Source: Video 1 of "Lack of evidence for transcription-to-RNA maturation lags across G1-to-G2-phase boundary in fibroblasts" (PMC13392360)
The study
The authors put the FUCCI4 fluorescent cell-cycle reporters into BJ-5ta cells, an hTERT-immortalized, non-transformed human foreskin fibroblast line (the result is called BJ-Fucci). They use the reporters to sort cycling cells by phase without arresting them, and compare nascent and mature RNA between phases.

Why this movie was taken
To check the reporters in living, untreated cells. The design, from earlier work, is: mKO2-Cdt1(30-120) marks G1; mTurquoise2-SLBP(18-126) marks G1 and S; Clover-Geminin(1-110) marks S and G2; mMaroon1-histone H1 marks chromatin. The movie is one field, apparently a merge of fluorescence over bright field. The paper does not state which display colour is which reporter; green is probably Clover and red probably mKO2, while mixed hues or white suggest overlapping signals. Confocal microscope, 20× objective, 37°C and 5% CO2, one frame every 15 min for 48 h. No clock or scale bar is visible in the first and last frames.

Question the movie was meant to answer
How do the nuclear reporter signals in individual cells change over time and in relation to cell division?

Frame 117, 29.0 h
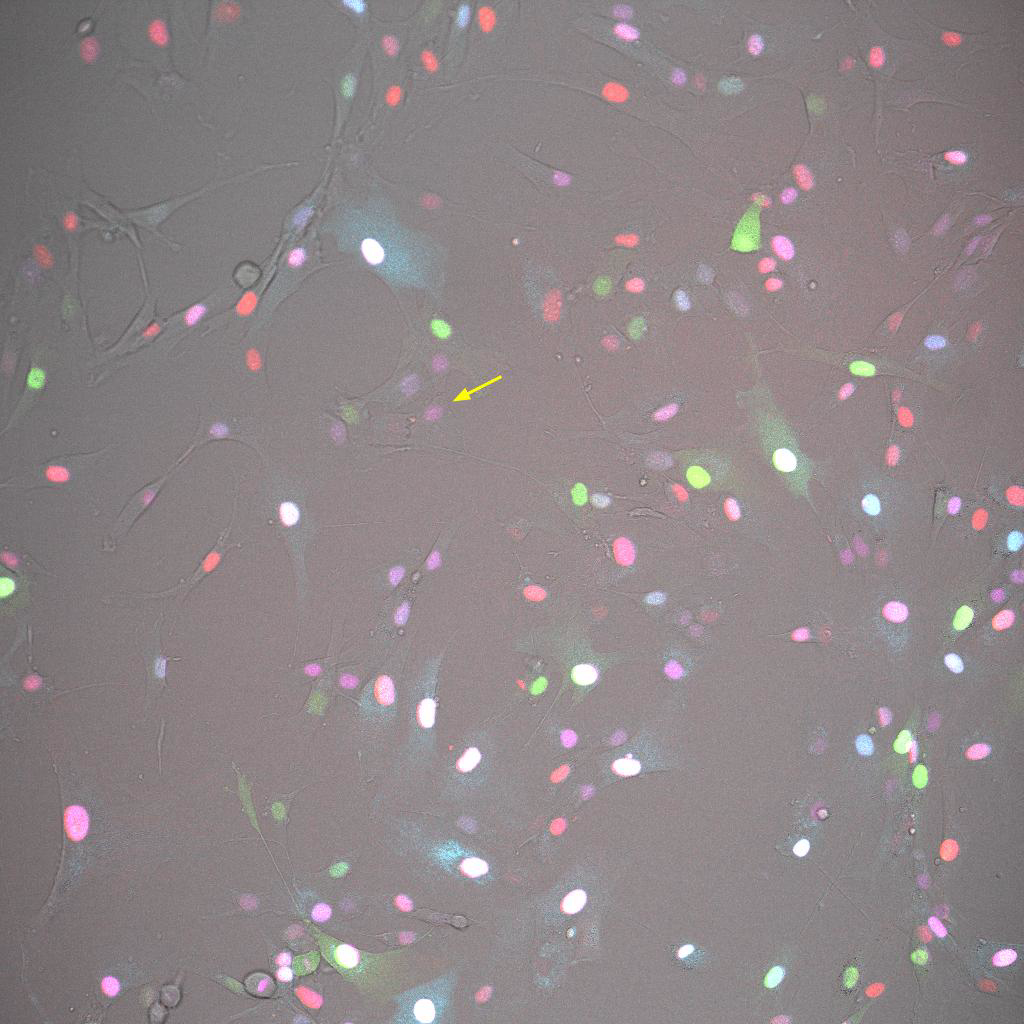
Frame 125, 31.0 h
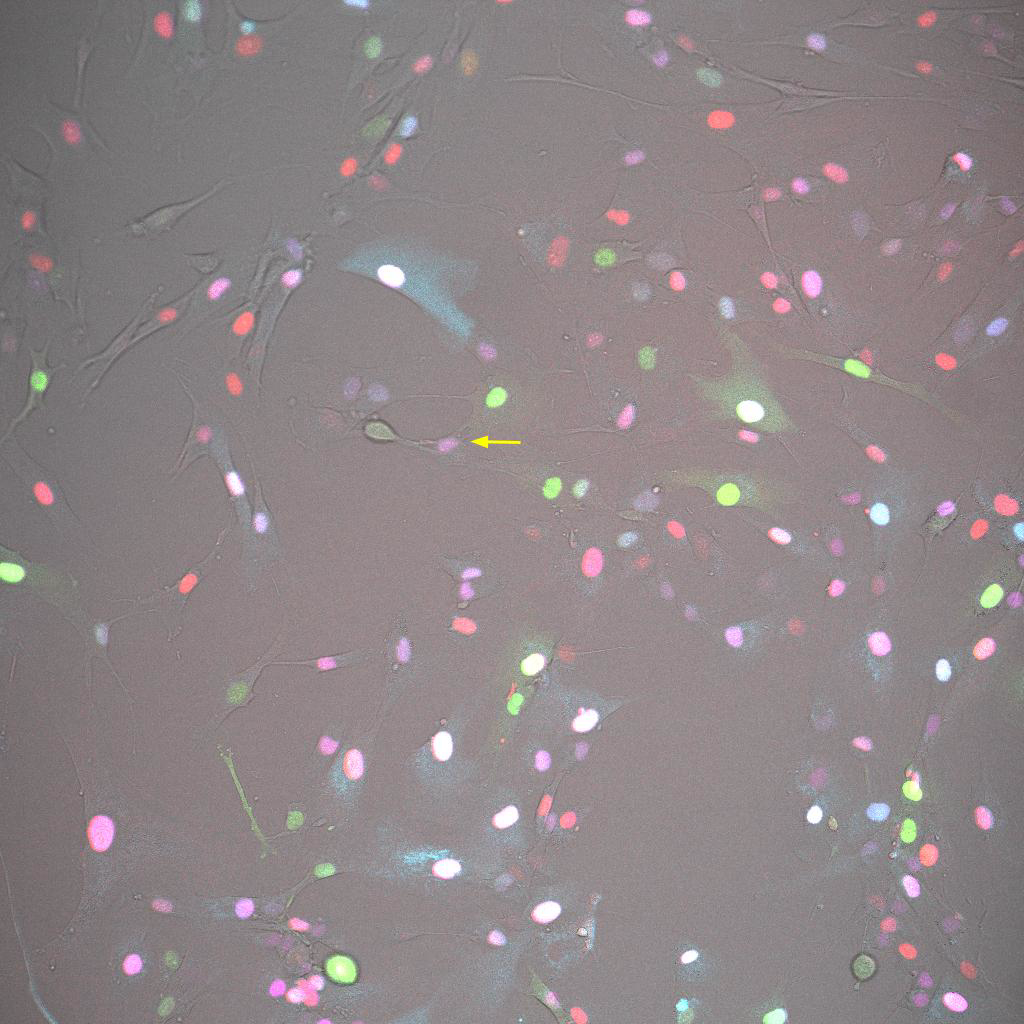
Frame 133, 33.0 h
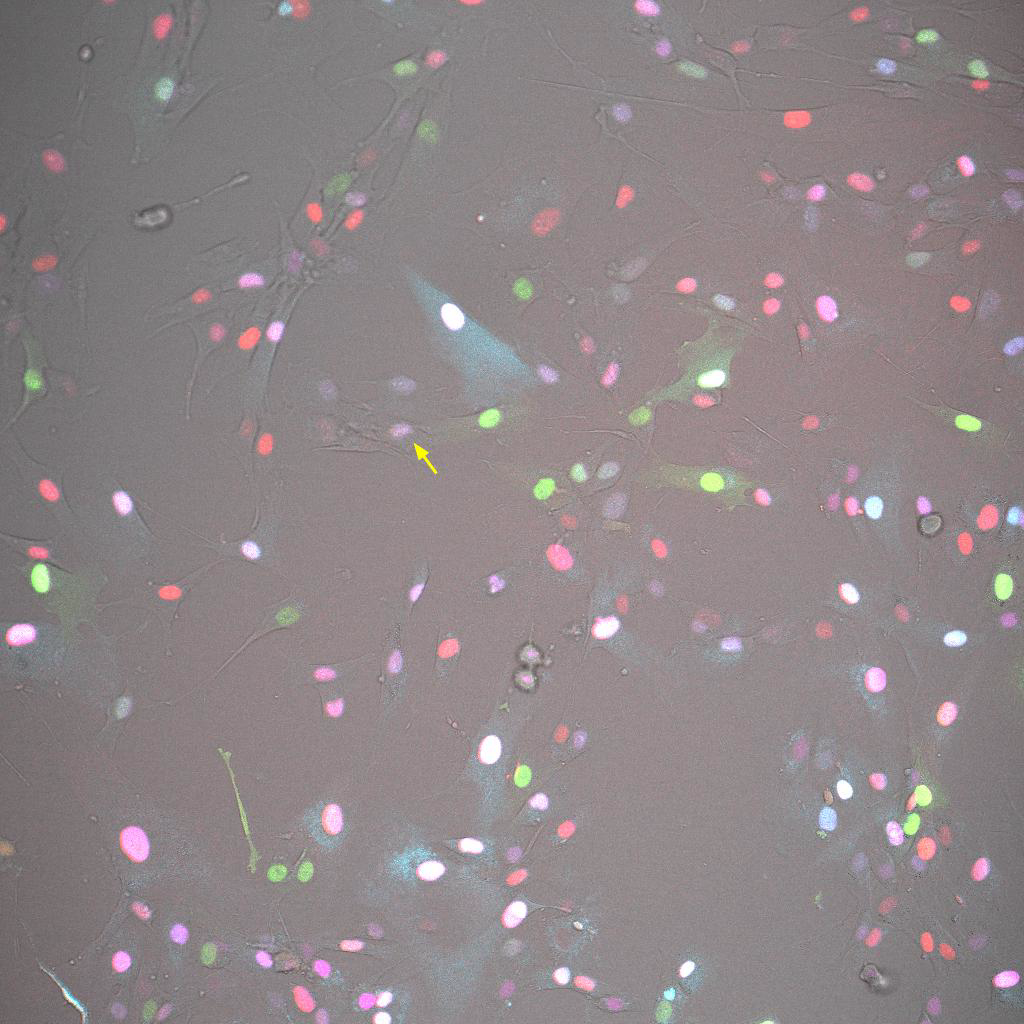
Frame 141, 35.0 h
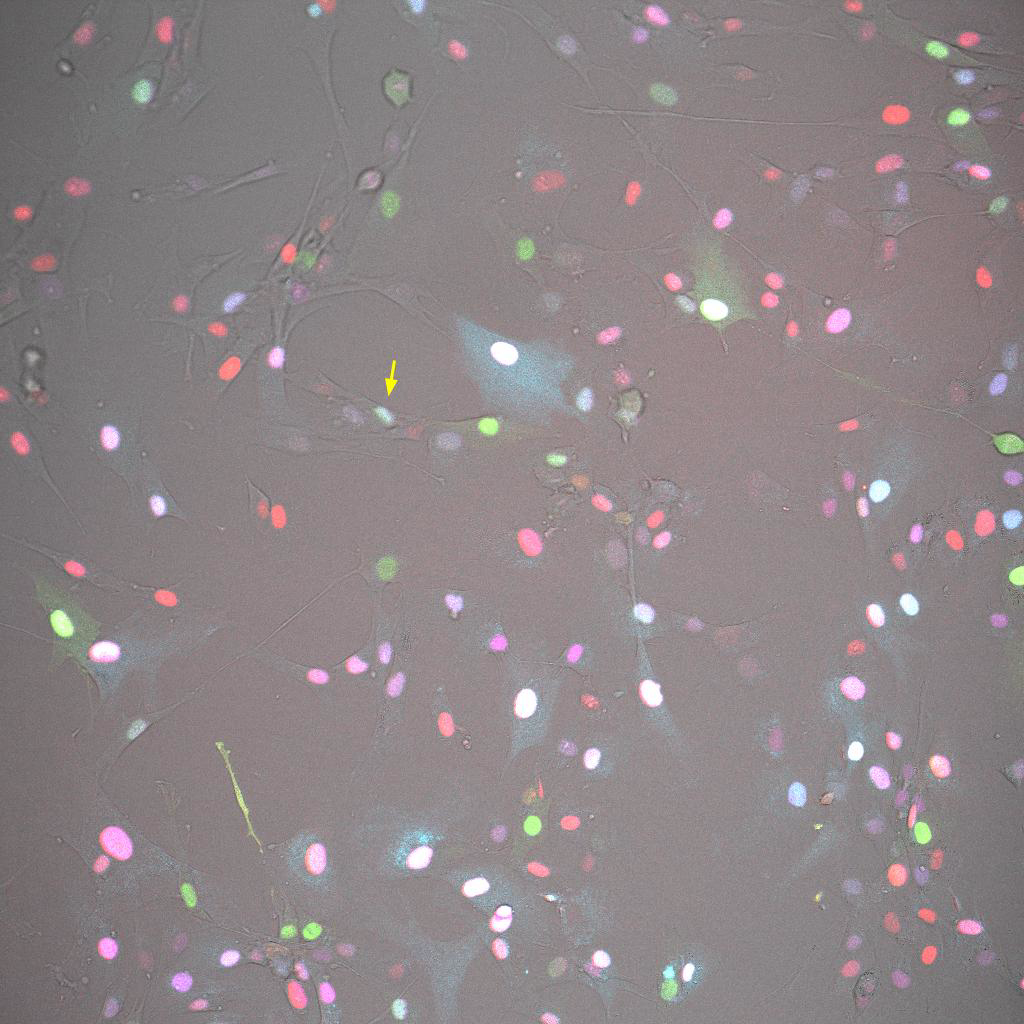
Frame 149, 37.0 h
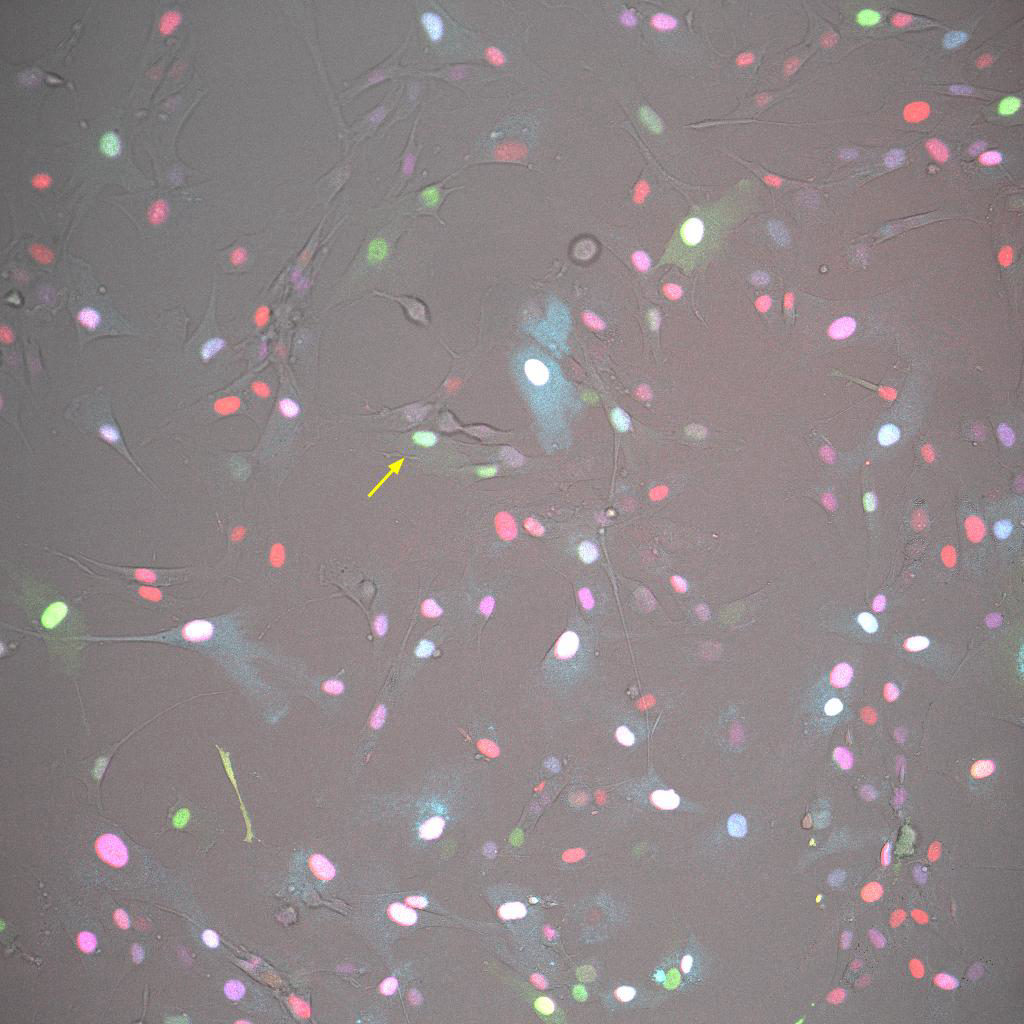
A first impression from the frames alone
A severed, apparently nucleus-free strand of cytoplasm keeps its Geminin signal for about 19 h, and a second signal joins it. Seen: the strand separates near 29 h. The nucleated parent floods with Geminin at about 30.5 h and loses it by about 31.8 h, but the strand keeps its signal to 48 h. It becomes more compact and brighter, and its mixture shifts from almost pure Geminin channel to a Geminin plus probable Cdt1/H1-channel overlap between about 33 and 37 h. Its outline still changes late (thicker near 39-41 h, hooked by 45-48 h). Established: Geminin destruction needs active APC/C, which is switched on in mitosis and G1. Inference: this may be a natural cytoplast, cut off in a G2-like state, in which mitotic APC/C activation never occurs without a nucleus. The late second signal could come from translation of leftover mRNA, slow fluorophore maturation, or autofluorescence of a dying fragment. The shape changes could be its own or caused by neighbours.

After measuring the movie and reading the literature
Nucleus-free cell scrap gains both opposing cycle reporters
A strand torn off a fibroblast about two hours before that cell divided kept its green S/G2 reporter for almost 19 hours while the cell lost its own, and over about ten hours it also gained red signal that is probably the opposing G1 reporter; two smaller scraps in the same movie changed colour in the same way.

The cause is untested: this is one movie of merged display colours, without raw channels or inhibitors. What is seen is clear. Just before dividing, a large fibroblast with green cytoplasm leaves a process that thins to a thread and parts at about 29.3 h. The parent floods with Clover-Geminin at 30.5 h, divides by 31.5 h and loses the green. The strand, with no histone signal or nuclear body, stays green to 48 h.

It does more than keep its signal. Total green along its length rises from 12.6k to 25.2k between 29.25 and 34 h and then holds near 30k. From about 31.5 h an mKO2-like component climbs from zero to about 19k by 41-42 h, gradually rather than in the 33-37 h step first described. Purely green nuclei keep their colour throughout, so drift and bleed-through are unlikely. Cyan rises slightly and magenta not at all. The strand lengthens, forms fans, shortens and re-extends, suggesting it was alive for many hours, though neighbours may have moved it.

Two smaller green scraps were tracked to the end and also turn yellow: mKO2-like signal rises 187 to 4,138 and 154 to 3,388 while Clover rises and largely holds. They were picked because they were yellow, their parents are unknown, and they look like inert debris. So three cases exist, but no frequency, and a living G2-like state is not required for the colour change. A fourth green sliver was lost early.

The Methods supply a clue. Clover-Geminin and mKO2-Cdt1 come from one bicistronic transcript, so leftover mRNA would make both. In nucleated G2 cells the Cdt1 piece is removed through SCF-Skp2, and the Geminin piece survives until APC/C is active. If neither route works in the strand, both accumulate. Whether that reflects loss of the nucleus or loss of protein destruction in general cannot be told, so the reader's APC/C-off cytoplast is only partly supported.

The main artefact rival is red autofluorescence of dying material: a non-green brown body also becomes more orange and another piece turns tan. Against it, red was collected in a narrow band, neighbouring channels stay low and green rises too.

The source paper quantifies nuclei and does not mention fragments. Natural motile cytoplasts are known; no indexed report of FUCCI reporters in one was found. Severing G2 processes by laser, with cycloheximide, proteasome inhibitor and reporter-free cells, would decide.

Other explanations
1. General failure of protein destruction in a failing fragment, with some continuing translation or maturation: about 22%. For: small inert-looking scraps A and B behave the same; the strand's lower end beads late. Against: the strand keeps changing shape for hours.
2. Residual Clover plus red autofluorescence of dying material: about 17%. For: a non-green brown body becomes more orange (RGB 21/12/5 at f130 to 34/22/5 at f190); another strand-like piece turns granular and tan (27/22/10); the scraps look like debris. Against: mKO2 was collected at 571-591 nm with separate 464-497 and 609-712 nm channels, and cyan is low and magenta absent in the strand; integrated green rises as well. All cells carry mKO2, so orange debris is not a clean autofluorescence control.
3. Slow maturation of already-made mKO2-Cdt1 alone: about 4%. Little mKO2 in G2 (Fig 1B); a 10 h rise is long.
4. Display drift or bleed-through, or a very thin nucleated cell: about 2% together.
Compaction explains part of the per-pixel brightening but not the integrated rise.

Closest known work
Nearest opened: PMC13419584 (passages), natural motile anuclear neutrophil cytoplasts of unknown lifespan. Same: nucleus-free and motile. Differs: cell type, origin, no cycle reporter. 
PMC10958192 (passages): APC-Cdh1 and SCF-Skp2 logic of the Geminin and Cdt1(30-120) pieces, in nucleated cells.
Abstract or opening only: PMC11042361 (tumour cells shed nuclei-free fragments), PMC12341899 and PMC7500557 (locomotion and mechanics of enucleated cells), PMC10911285 (APC/C latches).
Left as new: the time course of both FUCCI reporters in a shed nucleus-free fragment, against its own parent. The original FUCCI4 paper was not found by search or read, and older cytoplast work is thinly indexed.

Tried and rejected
Yellow-object search of all frames timed out; the faster one found the strand, A, B and an object at (623,523), plus false hits beside bright cyan cells with strongly negative blue. The (623,523) object was not counted: mixed colour when first tracked, and later frames captured a bright cell. First tracking of B jumped to a red-brown body; repeated with that body excluded. Green sliver near the parent: tracker failed (2 hits), visible by eye only to about f130. Orange-body sums in a check included red nuclei; replaced by a check. First mask undersized the early strand; line integrals used. Spearman P values not used because frames are autocorrelated.

